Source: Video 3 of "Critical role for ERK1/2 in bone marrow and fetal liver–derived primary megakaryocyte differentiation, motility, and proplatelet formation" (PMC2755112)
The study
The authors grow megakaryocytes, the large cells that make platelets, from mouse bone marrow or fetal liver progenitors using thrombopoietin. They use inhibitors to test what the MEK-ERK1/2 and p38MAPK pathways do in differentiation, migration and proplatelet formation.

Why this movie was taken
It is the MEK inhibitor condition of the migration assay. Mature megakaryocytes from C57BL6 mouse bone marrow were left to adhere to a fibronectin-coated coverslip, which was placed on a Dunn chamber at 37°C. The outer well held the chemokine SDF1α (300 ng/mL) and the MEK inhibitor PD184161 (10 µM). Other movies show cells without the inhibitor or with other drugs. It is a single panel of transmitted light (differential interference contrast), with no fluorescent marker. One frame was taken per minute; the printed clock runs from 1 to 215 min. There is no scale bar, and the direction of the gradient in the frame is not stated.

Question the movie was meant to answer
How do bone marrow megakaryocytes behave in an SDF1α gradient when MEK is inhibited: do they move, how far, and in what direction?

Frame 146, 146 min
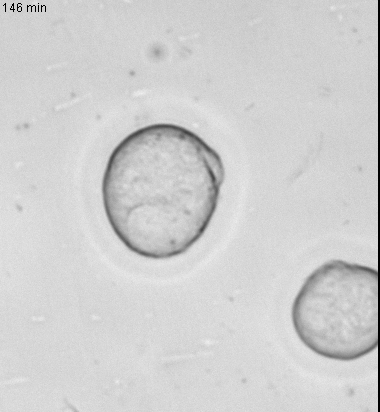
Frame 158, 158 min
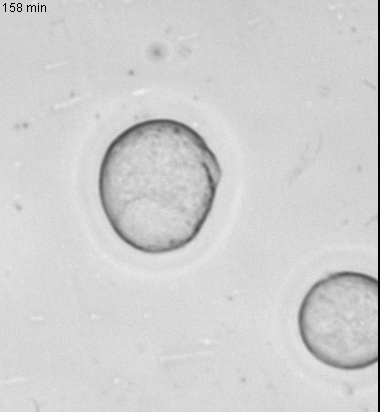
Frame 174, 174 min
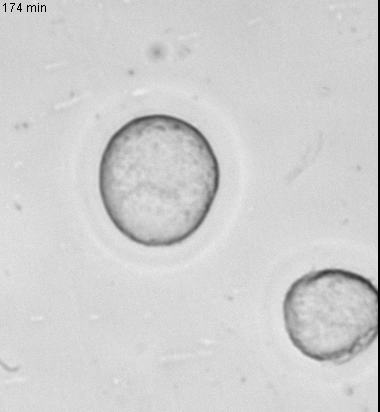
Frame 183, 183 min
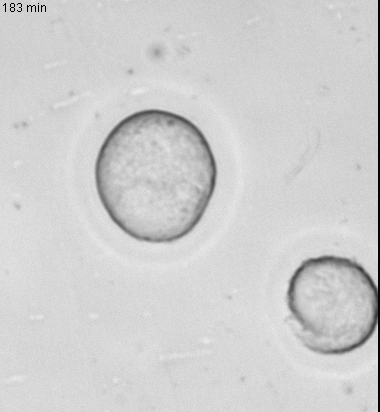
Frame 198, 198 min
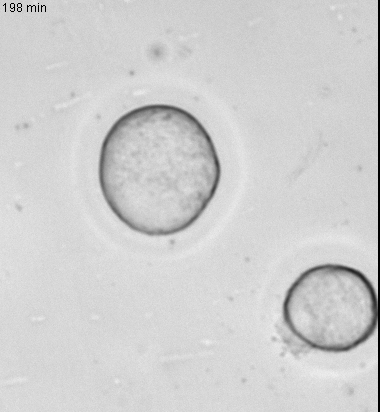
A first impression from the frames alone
A bleb travels round the rim while new margin seals behind it. In the frames clear membrane lies outside a dark arc of old cortex at 172 min. A filled bulge lies on the flank away from the large cell at 178 min, and the open layered edge has moved round to another flank by 183-184 min, with smooth dark margin where the bulge had been. This resembles the circus movements known in other blebbing cells, where membrane peels at one end and cortex re-forms at the other. I am not aware of it being described in megakaryocytes. The cell shifts mostly across its earlier path, so cortical work produces little net direction.

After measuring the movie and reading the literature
Travelling bleb is mostly the cell turning
In one event in one cell, a pale bulge that seems to run round a megakaryocyte's edge moves together with the cell's interior, which turns roughly 50-60 degrees, so it is not good evidence for a bleb wave with cortex healing behind it.

First, the limits. This is one event in one of two cells in one movie. The other movies could not be opened, the outer rim's own motion could not be resolved, and direct registration across 4-10 minutes was mostly indecisive.

The first reader saw a pale bulge pass round the rim of the smaller megakaryocyte, with dark margin behind it, and read a circus movement: membrane peeling ahead and cortex re-forming behind. The appearance is real. The cell goes from smooth to crenated at 170 min, then carries a clear crescent outside a dark arc from lower right, through the bottom, to lower left, closed by 190. A polar kymograph shows one diagonal, from 45-90 degrees at 174 to 129-159 at 188, absent from the preceding quiet period.

The reader named the refuting result: interior landmarks turning by the same angle. They nearly do. Minute-by-minute registration gives 58 degrees of clockwise turn over 173-188, and smaller patches away from the arc give 52-64. Angular kymographs show granules running parallel to the crescent, slowing with it and reversing slightly after 190. From 178 to 188 the crescent's leading end moves 48 degrees and the interior 42. The large cell turns -4 degrees, and the same cell during an earlier bleb 0. De-rotated images keep the bulge at about 4-6 o'clock. The dark margin left behind on screen does not appear at 75 and 90 degrees in a frame turning with the interior.

Several measurements go the other way. The inner arc moves 84 degrees net over 175-188, more than the interior. Before 178 the crescent midpoint outruns the interior by about 14 degrees, partly because the frame edge cuts it. Outer rim texture gave -69, +9 and +21 degrees, although the layer just beneath gave +42. Long-lag fits range from 48 to the search limit for 178 to 188. So a static membrane over a turning interior remains possible, and in that case the sealing test would not apply.

I therefore hold at about 75% that turning of the cell carries the crescent. Cause and mechanism are untested. Stress is possible: crenation was abrupt and granules are shed after 192. A still from the uninhibited movie also shows a clear lobe, so lobes alone say nothing about MEK. The paper's searched passages and migration figures report displacement only. The nearest paper opened, on MEK/Erk and leader blebs in melanoma, concerns a different behaviour.

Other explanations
1) True circus movement (tearing ahead, cortex re-forming behind). FOR: lab-frame travel and darkening; about 11 deg excess of the leading end over 174-188, and about 25 deg for the inner arc. AGAINST: the interior turns by nearly the same angle from 178, and no progressive darkening is seen at fixed material angles at 75 and 90 deg. About 8%.
2) Interior turning inside a more static outer membrane. FOR: the outline corner near 225 deg stays fixed at 177-187; rim texture gives no consistent turn. AGAINST: the open gap in the outer edge moves too, and the layer 10-15 px below the edge turns +42. About 15%; here cortex sliding under membrane is real, and my material-frame sealing test would not apply.
3) Focus change or drift. AGAINST: the main cell and debris stay sharp and unrotated. About 2%.
4) Cell stress or damage as the trigger. FOR: abrupt crenation, and granules shed from about 192. AGAINST: the rim smooths again. Compatible with any of the above; no viability marker.

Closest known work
Nearest opened: PMC4522647 (read at passages): melanoma leader blebs in confinement need MEK/Erk; shares large blebs and MEK inhibition, differs in cell type, confinement and no travelling or rotating bleb found in the passages.
PMC2755112 (opened): same movie; displacement only.
PMC9337749 (opened by keyword): bleb review; no circus movement found. It cites Wang et al. 2008 (PMC2176194) on membrane-cytoskeleton integrity in mouse megakaryocytes, which could not be opened.
PMC7028084, PMC6375592, PMC6211653, PMC4072513 (opened by keyword): no relevant passage.
PMC4328143: seen in search only.
Left as new: only that this one megakaryocyte turned in plane while carrying a bleb. Circus movements in other cells are established knowledge, not retrieved here.

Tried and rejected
Outer rim texture registration: noisy both ways. Long-lag registration: mostly decorrelated, indecisive. Lab-frame darkening as proof of sealing: not accepted after the turning-frame check, which itself assumes the rim turns with the interior. Focus or drift: rejected. Comparison: in the same cell's large smooth bleb at 137-150 the interior does not turn (0 deg) while the notch moves from roughly 130 to 215 deg and the cell shifts about 30 px, so the stepwise method can separate travel from turning. That event looks like the body passing into a bleb; it is separate and was not analysed further.

